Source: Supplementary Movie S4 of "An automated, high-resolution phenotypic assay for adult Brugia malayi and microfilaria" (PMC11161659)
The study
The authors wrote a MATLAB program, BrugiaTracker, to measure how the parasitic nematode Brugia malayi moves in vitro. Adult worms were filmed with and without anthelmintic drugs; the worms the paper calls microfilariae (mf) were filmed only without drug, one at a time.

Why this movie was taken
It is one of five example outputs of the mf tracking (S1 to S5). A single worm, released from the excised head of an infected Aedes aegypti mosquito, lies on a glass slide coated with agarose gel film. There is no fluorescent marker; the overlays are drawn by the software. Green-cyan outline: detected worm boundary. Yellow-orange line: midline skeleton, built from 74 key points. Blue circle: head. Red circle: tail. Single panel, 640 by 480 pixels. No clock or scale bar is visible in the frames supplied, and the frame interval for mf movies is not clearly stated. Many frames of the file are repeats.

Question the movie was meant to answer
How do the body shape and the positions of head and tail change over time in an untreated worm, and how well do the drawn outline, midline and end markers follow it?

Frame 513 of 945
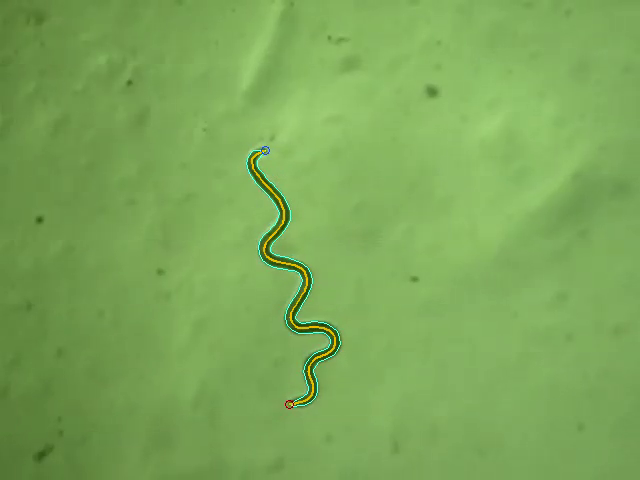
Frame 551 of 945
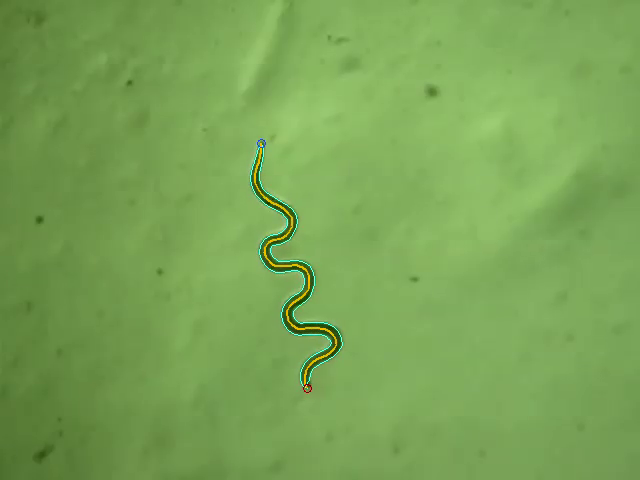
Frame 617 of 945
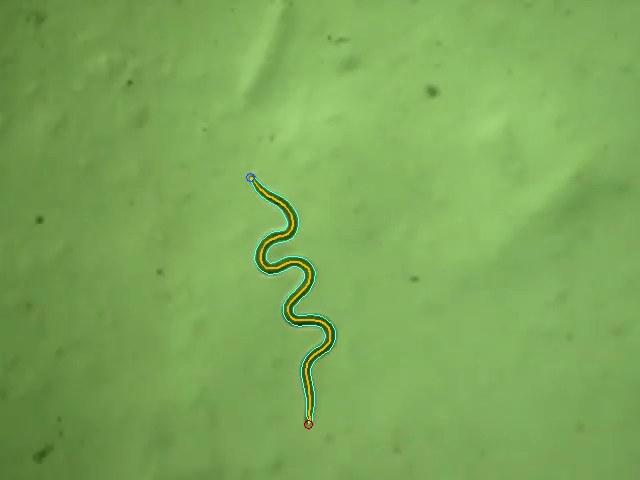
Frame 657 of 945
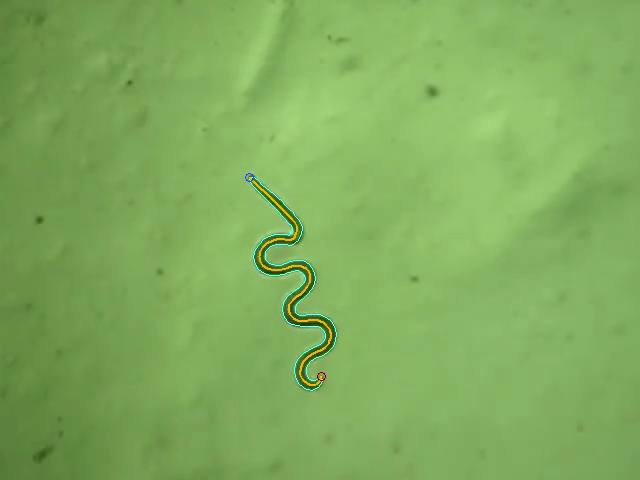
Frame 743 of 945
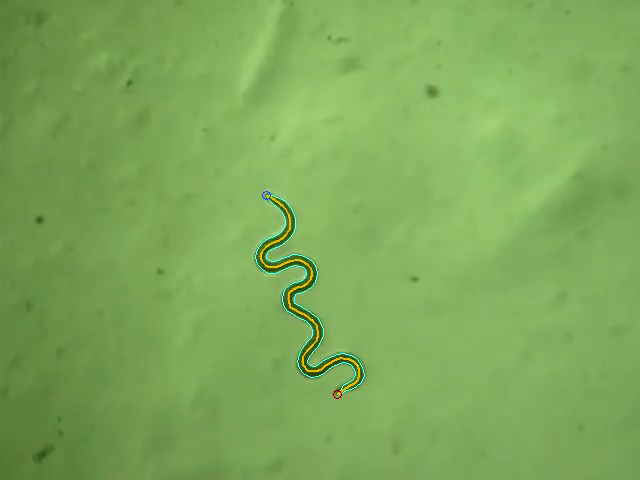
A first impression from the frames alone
The leading end nearly stalls at one frontier for half the movie while the trailing end keeps catching up. Seen: the labelled tail's farthest reach grows clearly up to about frame 458. It then returns to nearly the same zone at about 617, 808 and 835-861, with only roughly 1-3 body widths of new ground by eye. Over 458-861 the labelled head moves about 6-7 widths the same way. From about 673 the leading tip also sweeps more widely from side to side, and it ends displaced sideways. The notes treat each retreat separately and do not describe a lasting frontier. Inference: the worm may be meeting a local change in gel film, moisture or chemistry, may be searching locally, or may be losing thrust. No obstacle is visible.

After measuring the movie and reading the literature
Worm's stalled front: more backing up, not slowing
In this one film the worm's front end gains little new ground in the second half because it backs up more often and folds more deeply, while its forward crawling speed stays the same; an even longer stall occurred earlier in the same film.

First, what cannot be tested: nothing in these films shows why the worm turns back. There is one worm on this patch and no image of the gel ahead. One of my own tests also failed. Resampling the whole film had seemed to make the slowdown unremarkable, but it could not detect a simulated stall (0 of 200), so I no longer use it.

The reader saw the leading end gain little ground after frame 458 while the trailing end moved up. The contrast is real: 25 px, about three widths, against 71 px by frame 861. It is slower than first-half steps predict (P = 0.043), although part of the early gain was probably uncurling. But it is not one frontier starting at 458. The record is a staircase with four flat stretches; the longest, 159-419, comes earlier, and three further rises follow 458. The trailing end moves no faster late. The wider late sweeping is not supported.

In this worm the difference lies in retreats, not in crawling speed. Five forward runs starting before 458 average 54.9 px per 100 frames and five after average 56.4, the latter helped by one fast run. Retreat share rises from 0.17 to 0.36. The tip travels nearly as far in both parts, and the body folds more deeply, its end-to-end distance falling from 0.74 to 0.58 body length. Retreats cluster in 458-673 (share 0.50, P = 0.028), but I chose that window after seeing the data; for the whole second half P is 0.10. A brief change of state is therefore possible, not shown. A fixed barrier is unlikely, since the limit keeps moving and no edge is visible, though a speck lies near the farthest point.

Other worms give mixed support. Retreat rises late in 3 of 4, but forward speed holds in only 2 of 4. Only S3 travels enough to compare, and its leading end also stops setting records halfway.

The paper already plots this worm's forward and reverse bouts in Fig. 7D (76% and 24%), and they agree by eye with mine. It does not plot maximum reach. The figure colours the leading end as head, whereas the movie marks it as tail. The fast, sweeping motion of that end fits the paper's description of a probing head, so in S4 it is most likely the head. Fig. 7 opposes the markers in 4 of 4 matched movies, but forward shares settle it only for S4 and S2.

Run-and-reverse crawling is well known in C. elegans. I judge the finding mostly ordinary.

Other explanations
1. Temporary change of state (local-search-like) at 458-673: about 12%. For: retreat 0.50 there; 3 of 4 other worms also retreat more late. Against: falls to 0.25 after 673; heading spread and lateral sweep are lowest there, opposite to wide searching; post hoc window; no stimulus.
2. Local obstacle, gel or moisture boundary: about 5%. For: a small dark speck near (328,438) beside the farthest tip positions. Against: record advanced in 3 further steps; no visible edge; a longer plateau lies 25-58 px further back. A smooth chemical or moisture gradient cannot be tested here.
3. Loss of thrust or fatigue: about 2%. Against: per-run forward speed unchanged (5 vs 5 runs). For: net sliding falls from 38 to 18 px/100 frames; S2 and S3 do slow.
4. Change of heading or axis choice as sole cause: under 1%.
5. Tracking or drift artefact: under 1%.

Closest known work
PMC11161659 (opened): nearest. Same worm, with its retreats already plotted in Fig. 7D. Left as new: only the record-reach staircase, and that forward speed holds while retreat share rises, in one worm.
PMC8570696 (opened, passages): C. elegans spontaneously cycles between runs, reversals and turns; same kind of pattern, other species, large samples.
PMC4358340 (opened, passages): C. elegans local then global search; abrupt turns over about 15 min, not shown here.
PMC4133384 (opened, passages): heat drives local searching in skin-penetrating larvae; similar measure, other species, stimulus given.
PMC7789620 (opened, passages): L3 in dissected Aedes heads; bears on life stage, not crawling.
Searches returned no paper on a crawling frontier in filarial larvae.

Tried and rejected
Whole-film block resampling as a null: withdrawn, no power in a positive control (0 of 200). A fixed frontier. Loss of forward speed in S4. Wider late sweeping. Axis choice. Drift. Marker tracking in S1 and S5 first failed on the yellow banner and was redone. Not run, because impossible here: gel imaging, same-patch repeats, slide rotation.

